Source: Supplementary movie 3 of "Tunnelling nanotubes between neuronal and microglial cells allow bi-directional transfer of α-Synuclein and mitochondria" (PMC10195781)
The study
The authors co-culture human SH-SY5Y neuroblastoma cells ("neuronal cells") with human HMC3 microglia and ask whether nanotubes form between them and whether α-Synuclein aggregates or mitochondria are exchanged.

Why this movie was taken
It is the live-imaging part of the mitochondria experiments. Microglia were labelled with MitoTracker Red CMXRos (red, mitochondria) before seeding; neuronal cells were loaded with α-Synuclein fibrils (α-Syn488, green). They were co-cultured for 24 h, then imaged by spinning disk microscopy (60X oil objective) every minute for 30 min. Left: red and green merged, with a clock (00:00:00 to 00:30:00) and yellow and orange-looking arrowheads (the caption says yellow and gray) on particles the authors followed. Right: an inverted grey view, not described in the caption, apparently the red channel of part of the same field. A far-red actin stain was also recorded but is left out of the video, so nanotubes are not directly shown. Scale bars 10 µm.

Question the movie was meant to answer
What do the MitoTracker-labelled particles located between cells do over 30 min, relative to the microglia and the α-Synuclein-loaded cell?

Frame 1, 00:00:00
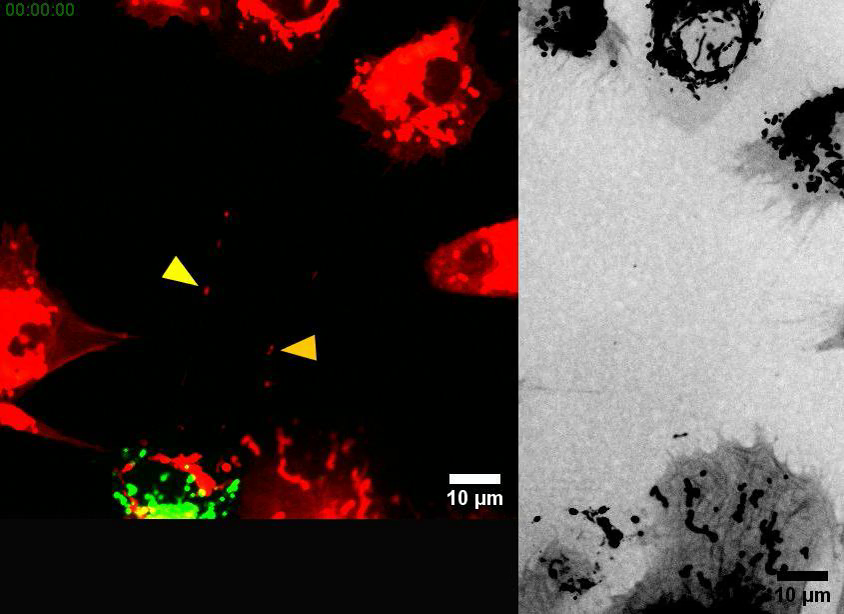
The system is a co-culture in which HMC3 microglia and SH-SY5Y neuronal cells may exchange organelles through tunnelling nanotubes. In other cells, these thin actin-containing bridges span open gaps, and motor proteins can carry mitochondria along them. MitoTracker CMXRos enters mitochondria according to membrane potential and then largely binds there, so the signal marks probable microglial origin rather than present respiratory health. The experiment asks whether particles between cells travel, and toward whom.

After 24 h together, the microglia hold dense mitochondria around their dark nuclei, while one flattened cell beside the loaded cell spreads fewer, short tubular mitochondria through a ruffled, spiky margin. The α-Synuclein-loaded cell, presumably neuronal, already contains MitoTracker-positive bodies among its aggregates, and the grey view adds a fine labelled mesh on the far side of its pale nucleus. The bodies could be mitochondria received earlier. The mesh looks more like a cell's own mitochondrial network, either this cell's, stained by leaked dye, or an overlapping neighbour's. From astrocytes, MitoTracker can stain neuronal mitochondria without any mitochondrion moving (PMC13030966).

Several labelled particles, about 1 µm across, lie in the gap between cell bodies, some roughly in file, and a dumbbell-shaped one sits just beyond the flattened cell's edge. That size suits small mitochondria or fragments. The alignment hints at an unseen bridge, but with actin omitted they could instead be in thin processes, vesicles or debris left on the substrate. One frame cannot show movement or direction.

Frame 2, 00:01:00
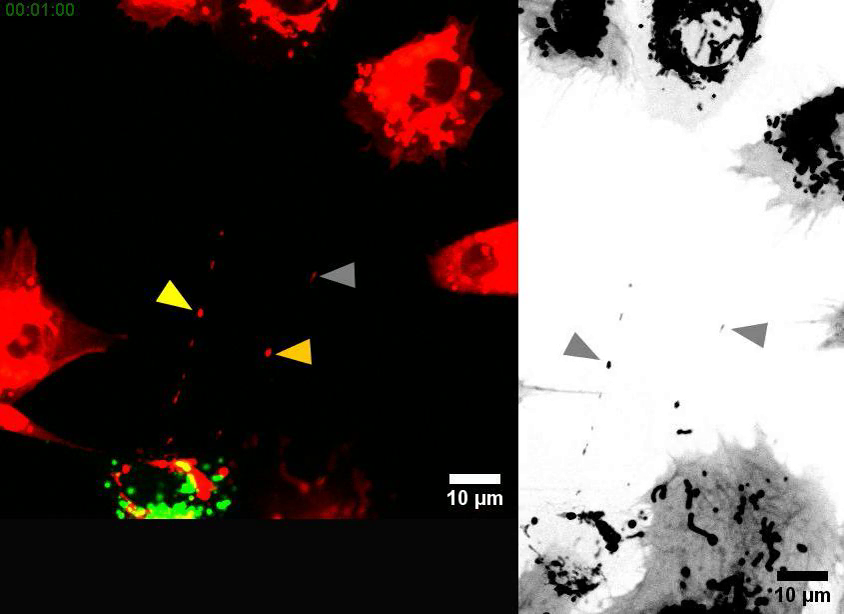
A file of MitoTracker-labelled particles moves about 4 to 5 µm toward the α-Synuclein-loaded cell in one minute. The yellow-marked particle and the two behind it advance along their common axis with nearly unchanged spacing, while the two particles nearer the flattened cell barely move, so stage drift cannot explain the shift. The average, about 0.07 to 0.08 µm/s, is slow but plausible for motor-driven mitochondria. Yet the shared step suggests that all three ride one unseen strand, which could itself be sliding or being pulled; independent motors would more likely spread them apart.

More faint, elongated particles now extend this line almost to the loaded cell, strengthening the case for a continuous thin bridge or process. Their sudden appearance may reflect a focus change, so they are not evidence of new cargo. The neighbouring microglial cell also reaches this line: in the grey view its thin, faintly labelled process tapers out to the file just ahead of the yellow-marked particle. The two may touch or merely cross. No marked particle has entered the loaded cell, and neither a donor cell nor an open-ended nanotube is identified.

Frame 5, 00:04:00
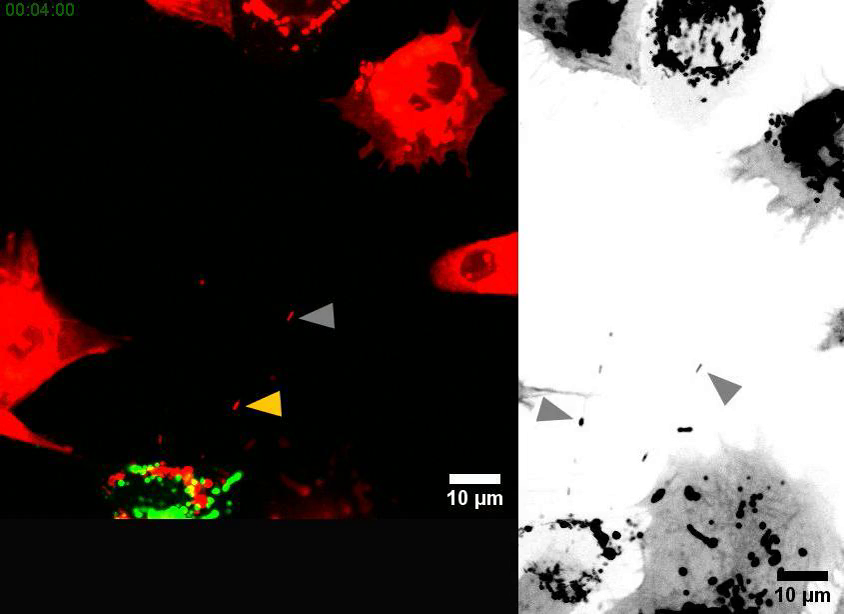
Two files of MitoTracker-labelled particles converge on the α-Synuclein-loaded cell, each moving in bursts. The yellow-marked file creeps, then its marked particle jumps about 8 µm in the last minute. The orange- and gray-marked particles make their largest step, 6 to 7 µm, a minute earlier, so the orange one was only briefly near-stationary. Different timing, plus a dumbbell-shaped body that stays put, argues against stage drift. Neighbours share each burst but not its size. Behind the yellow-marked particle the gaps widen by about 1.5 to 2 µm, whereas the main particle ahead of it moves less and is approached by about 3.5 µm. One rigid strand reeled in from its end would move them all alike. Motors partly coordinated along a shared track, or a slack strand that folds or tilts near the cell, fits better; fluid moving loose strands remains possible.

The yellow-marked particle leaves the merged view but persists in the grey view, so it was not delivered. The file's frontmost faint particles can no longer be told from the loaded cell's own signal; contact, uptake and overlap look alike.

Mitochondria in the flattened cell go from short tubules to rounder bodies, probably stress fragmentation or swelling. Illuminated CMXRos may add to it: in human 143B cells, irradiating this dye collapses mitochondrial membrane potential (PMC6009383).

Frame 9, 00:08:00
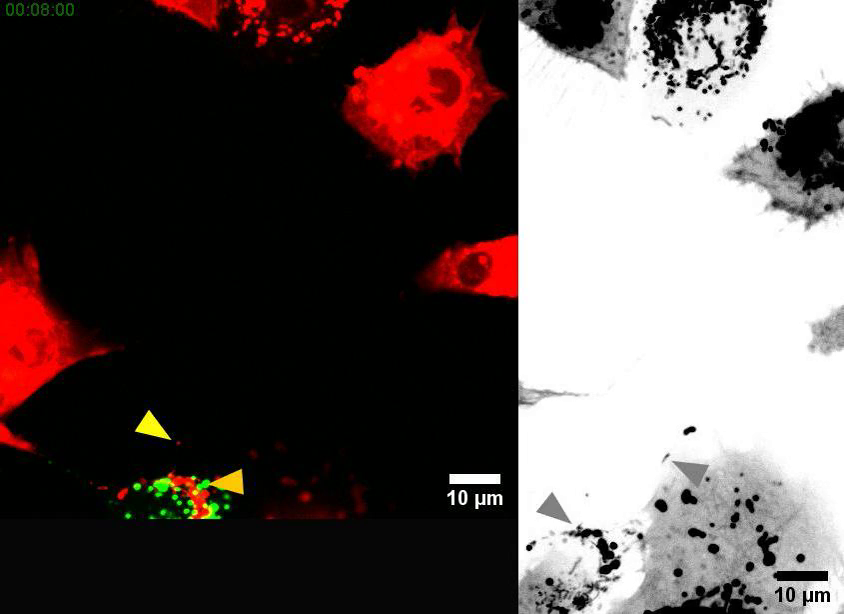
The loaded cell is collecting the particles, and members of both files reach it. The orange-marked particle travels about 16 µm in four minutes, touches the cell's rim at 7 min and by 8 min lies among its MitoTracker and α-Synuclein bodies. That is arrival, but entry and resting on the membrane look alike here.

The yellow-marked one jumps about 9 µm between 5 and 6 min, slows to under 2 µm near the cell and is probably at the rim by 8 min. The dot then still 6 µm short is most likely its follower, which covers about 6 µm while the leader slows. Cargo therefore seems to move partly on its own, not fixed to one strand. A second follower is last seen at 6 min at the tip of the neighbouring microglial process, where a faint oblique thread about 12 µm long shows. The gray-marked particle follows steadily, about 18 µm in all, passing the still-immobile dumbbell.

The microglia remain active. One across the gap pushes out a labelled bulge at 5 to 6 min and withdraws it, leaving only a faint speck that never crosses. Another's lower process draws back, and by 8 min α-Synuclein dots and MitoTracker bodies form a chain between its tip and the loaded cell, as a stretched link would.

The granular microglial cell's long mitochondria have broken into shorter pieces, and the flattened cell's tubules round further, supporting the mitochondrial stress suggested earlier.

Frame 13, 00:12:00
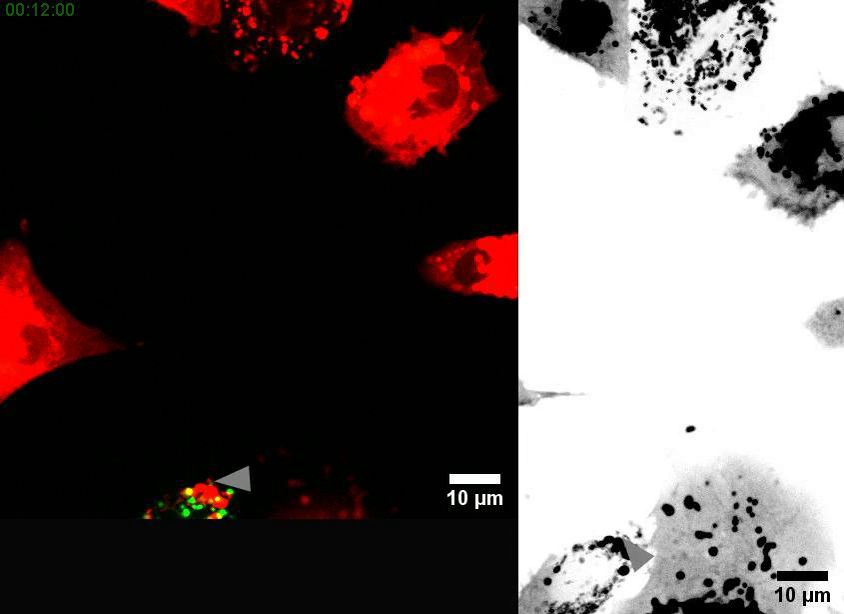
The last followed particles close in on the α-Synuclein-loaded cell, which itself is contracting. The particle left 6 µm short in the yellow-marked file covers that distance and is at the cell's rim by 9 min. The gray-marked one travels about 17 µm, roughly 5 µm per minute until 11 min and then half that, and ends at the rim at 12 min beside MitoTracker-labelled bodies. It looks elongated along its path, as cargo in a taut thin strand would, though motion could smear it. Membrane contact still cannot be told from entry.

Meanwhile the loaded cell's outer bodies draw inward by about 7 µm on the side facing the neighbouring microglial cell. That microglial cell's lower process shrinks to a stub by 9 min and is gone a minute later, and the chain of α-Synuclein and MitoTracker dots that joined it to the loaded cell is lost, so a link there may have broken. Retracting processes could haul particles in, but the upper rim recedes far less than the particles travel, so that contraction alone is not enough. The flattened cell's margin also draws back, by about 2 µm, while the dumbbell stays put.

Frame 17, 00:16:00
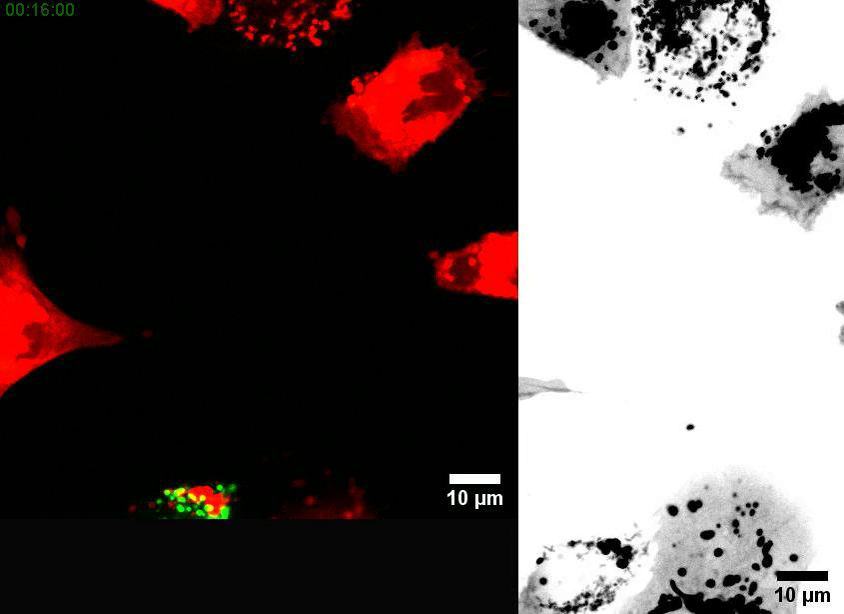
The delivery phase seems to be over: the followed particles are now part of the α-Synuclein-loaded cell's own cluster, and no new ones cross the gap from the microglia. The gray-marked particle can no longer be told from the large MitoTracker-labelled bodies massed at the cell's upper rim, which hold their place, so the earlier contraction has largely stopped. α-Synuclein aggregates reshuffle among these bodies and overlap more of them by 16 min. They may share lysosome-like compartments, but stacking or a focus change would look the same, and entry is still unproven. An end to traffic fits a small number of particles already in the gap better than a standing bridge with continuing supply.

The neighbouring microglial cell starts to bleb: two rounded, labelled bodies grow past its upper margin, the larger 4 to 5 µm long by 16 min, where one of about 2 µm stood at 12 min. Actomyosin tension pushing membrane off a weak cortex is the usual cause.

In the granular cell across the gap, the faint diffuse label of its thin margin fades, leaving a few labelled specks about 4 to 5 µm beyond the visible rim. They may have been stranded by retraction, or they may still lie in cytoplasm too dim to see.

The flattened cell's margin also shrinks by 2 to 4 µm, its mitochondria still rounded, while the dumbbell stays put.

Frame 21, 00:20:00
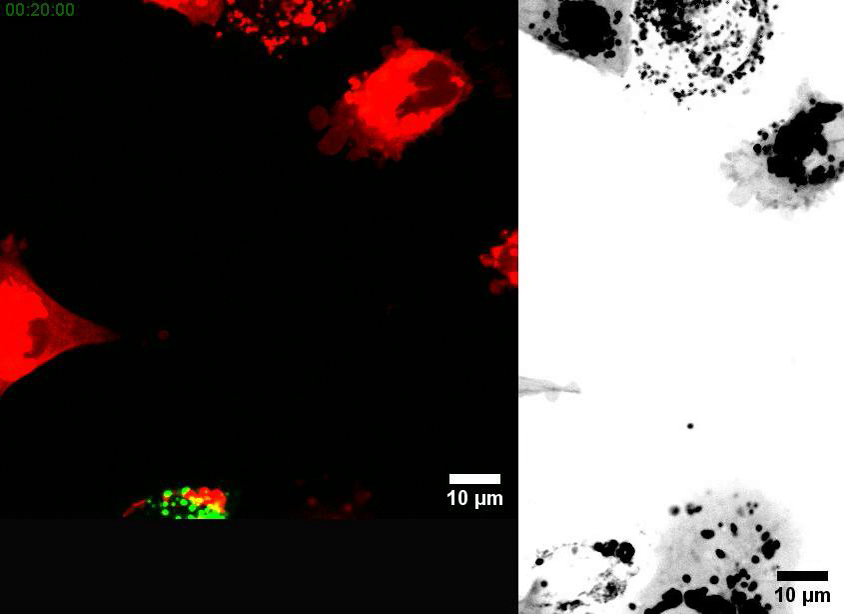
The microglia are now contracting and blebbing more widely, as expected when actomyosin tension and pressure push membrane off a weakened cortex. The microglial cell across the gap grows smooth lobes, the largest 4 to 5 µm wide by 20 min. The labelled cell below it withdraws about 10 µm, mostly by 18 min, then turns knobbly. Phototoxic stress or early apoptosis could explain both. The lobes carry diffuse label without distinct mitochondria, so some dye probably lies outside these organelles, and a labelled particle need not be a mitochondrion.

A faint fragment appears where that cell withdrew and, if it is the same one, shifts roughly 10 µm obliquely toward the α-Synuclein-loaded cell between 19 and 20 min. Released debris or a loose strand fits as well as transport.

In the loaded cell, the share of MitoTracker bodies overlapped by aggregates ends about where it was at 16 min, so my suggestion of shared compartments gains no support. A thin labelled process becomes visible on its far side. The flattened cell keeps shrinking, its mitochondria rounded.

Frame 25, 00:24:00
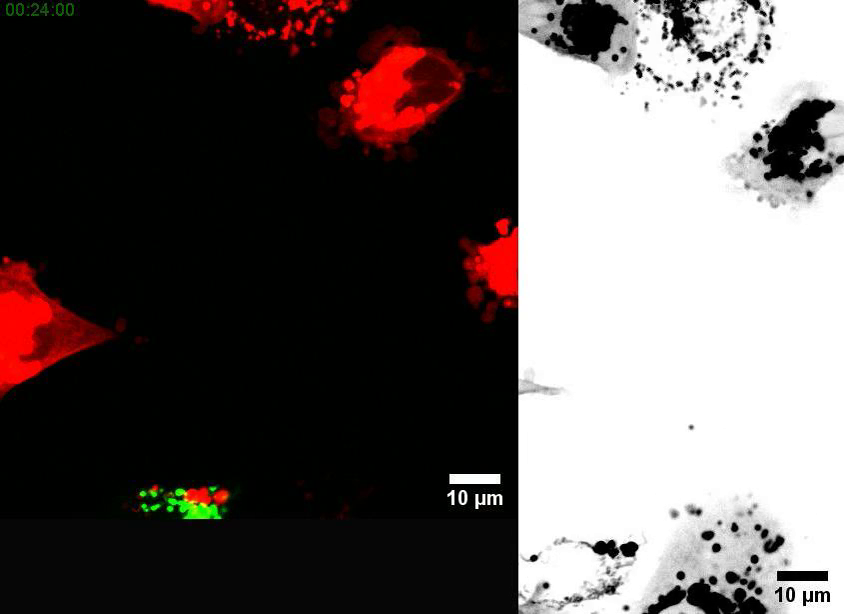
Blebbing is spreading among the microglia, and no new particle visibly reaches the α-Synuclein-loaded cell. The cell that withdrew earlier swells back into view by about 4 µm and grows rounded blebs, mostly from 22 min. Its neighbour's lobes change from minute to minute, as when a rebuilt actin cortex pulls blebs back, so the membrane is active rather than simply swelling. Light stress or early apoptosis both still fit.

A microglial cell on the other side draws its thin, faintly labelled process back by about 3 µm, and a speck near the tip seems to move with it. Retraction can therefore probably carry labelled material without motors.

The faint fragment noted earlier shifts another 9 µm or so by 21 min. Dim specks then appear far away, off any path to the loaded cell; if they are the same object, it is drifting debris.

The loaded cell's far-side process shortens, while α-Synuclein aggregates spread into that region and MitoTracker bodies stay at the upper rim. The dumbbell remains in place but fades, perhaps from bleaching or focus.

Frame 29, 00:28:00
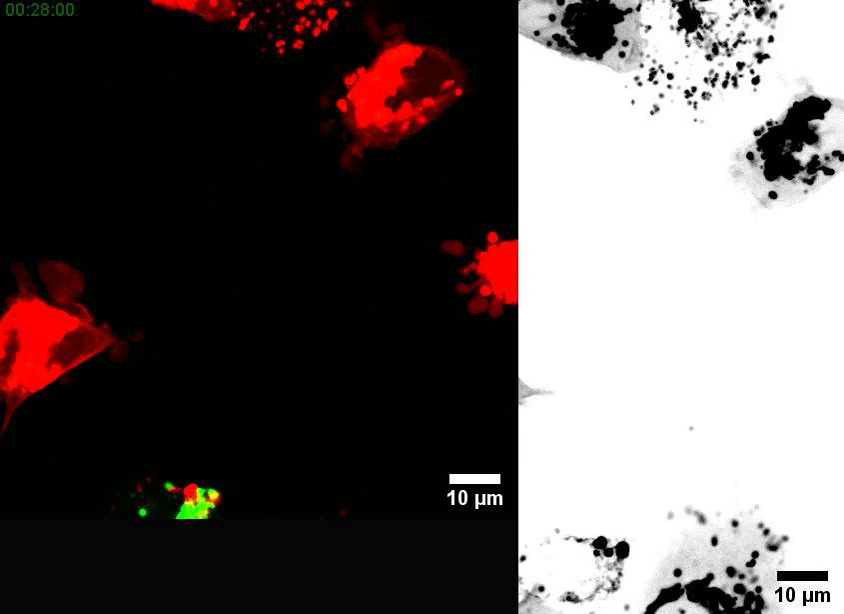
Cell stress intensifies in the microglial cell beside the α-Synuclein-loaded cell, which had so far put out only small lobes. Its pointed tip stays put, probably still adhered, while its mitochondria-packed body shifts about 4 µm toward it and leaves a narrow tail behind. Blebs swell near the tip by 27 min and along the upper side by 28 min, the largest 7 to 9 µm wide, as when a contracting cortex squeezes cytoplasm through weak spots.

The granular cell's mitochondria, in short pieces since about 8 min, remain small separate bodies. With the flattened cell's earlier rounding, this suggests a cause shared by several cells, probably light and dye, rather than α-Synuclein alone.

The loaded cell tightens as well: most of its scattered aggregates join one mass, reversing their earlier spread, and its rim bodies pack closer. Overlap between aggregates and MitoTracker bodies rises again, so it follows reshuffling and cannot establish shared compartments.

No new particle crosses the gap, and the dumbbell fades without moving. Delivery thus remains confined to the early phase.

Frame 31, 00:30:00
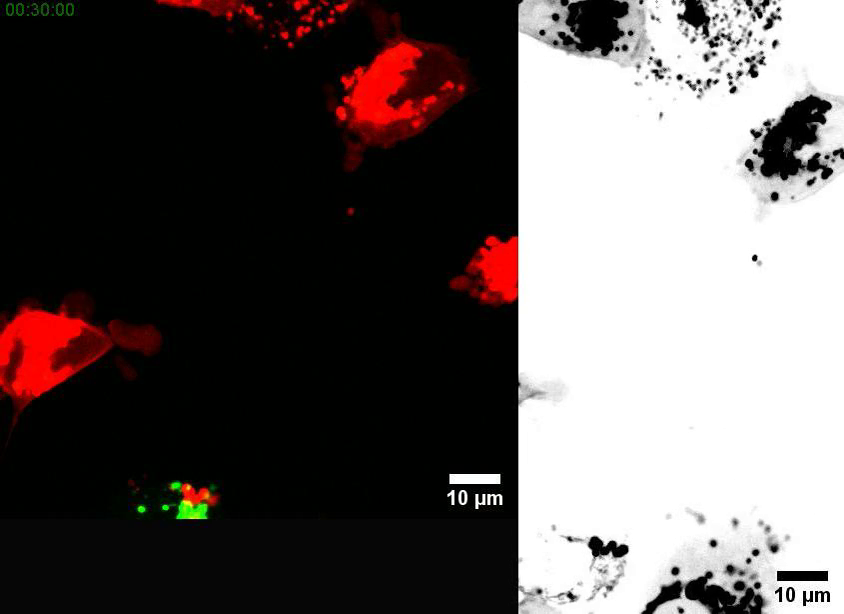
A microglial cell now appears to release labelled material late, well after the followed particles arrived. A MitoTracker-labelled particle emerges at the lower edge of the blebbing cell across the gap at 29 min. If it is the same one, it moves about 11 µm by 30 min with a fainter companion, heading roughly toward the α-Synuclein-loaded cell but still some 60 µm short. At about 0.18 µm/s, motor transport in an unseen nanotube, recoil of a strand or drift of shed debris all fit, and one step cannot separate them.

The microglial cell beside the loaded cell loses more than half of its large upper bleb as one at its tip reaches about 10 µm, consistent with a cortex healing in one place and failing in another. The granular cell still has a labelled speck or two beyond its visible rim, as before.

In the loaded cell, aggregates and MitoTracker bodies separate again. The movie therefore supports directed arrival at this cell, but not proven entry or intact mitochondria.

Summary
The co-culture places MitoTracker-labelled microglia around an α-Synuclein-loaded cell, where thin actin-containing bridges could carry organelles across open gaps. From 0 to 12 min, small labelled particles already in the gap converge on the loaded cell. They advance in bursts along at least two lines. The orange-marked one reaches the rim at about 7 min, the yellow-marked one probably by 8 min with its follower at 9 min, and the gray-marked one at 12 min. Particles in a line share bursts but not step sizes, which suggests partly independent movement along a common track or a slack strand.

By 16 min the gap is nearly empty and the loaded cell, which contracted during delivery, holds its MitoTracker bodies at its upper rim. This fits a limited set of particles better than continuing supply. Meanwhile mitochondria round up in the flattened cell by 4 min and break into pieces in the granular cell by 8 min. The first blebs grow on a microglial cell between 12 and 16 min, and retraction and blebbing are widespread from 18 to 20 min, so stress increasingly shapes the scene. At 29 to 30 min a particle emerges beside a blebbing microglial cell but remains far from the loaded cell.

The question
The movie answers this partly. The followed MitoTracker-labelled particles move away from the distant microglia and toward the α-Synuclein-loaded cell, travelling roughly 28 to 47 µm before joining its rim. The frames from 0 to 12 min show this, and by 16 min the particles have merged with the cell's cluster. A dumbbell-shaped particle beside the path never travels, which argues against stage drift or bulk flow.

The movie does not show the followed particles leaving a microglial cell, an identified nanotube, or entry into the cytoplasm. A thin microglial process and a faint oblique thread do meet one file, but their role is unknown. The loaded cell also holds or overlaps a fine labelled mesh from the start, so label alone cannot prove a mitochondrion's origin; MitoTracker can pass from astrocytes to neurons without mitochondria (PMC13030966). Arrival is therefore clear, whereas microglial origin and transfer of intact mitochondria are unproven.

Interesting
First, particles in one file move in the same bursts, yet gaps widen behind the yellow-marked particle and close ahead of it (1 to 4 min), and its follower catches up as it slows near the cell (6 to 8 min). A rigid strand reeled in would not do this. I am moderately confident of the spacing changes, less so of the cause. Imaging actin and membrane every few seconds, with marks bleached on the strand, would separate sliding or folding strands from moving cargo; motor or myosin inhibitors would then test what drives it.

Second, mitochondria become round in the flattened cell by 4 min and fragment in the granular cell by 8 min, before widespread retraction and blebbing. The shape change is clear; light and dye stress is a probable cause, since irradiated CMXRos damages mitochondria in other cells (PMC6009383). Lower light doses, dye-free controls and a genetically encoded mitochondrial marker would test it.

Third, stressed microglia have labelled specks beyond their visible margins (16 min, 29 to 30 min), and their blebs carry diffuse label. Shed material could therefore pass for transferred mitochondria. I am fairly unsure; a mitochondrial matrix protein plus a membrane marker, followed by electron microscopy, would identify the particles.

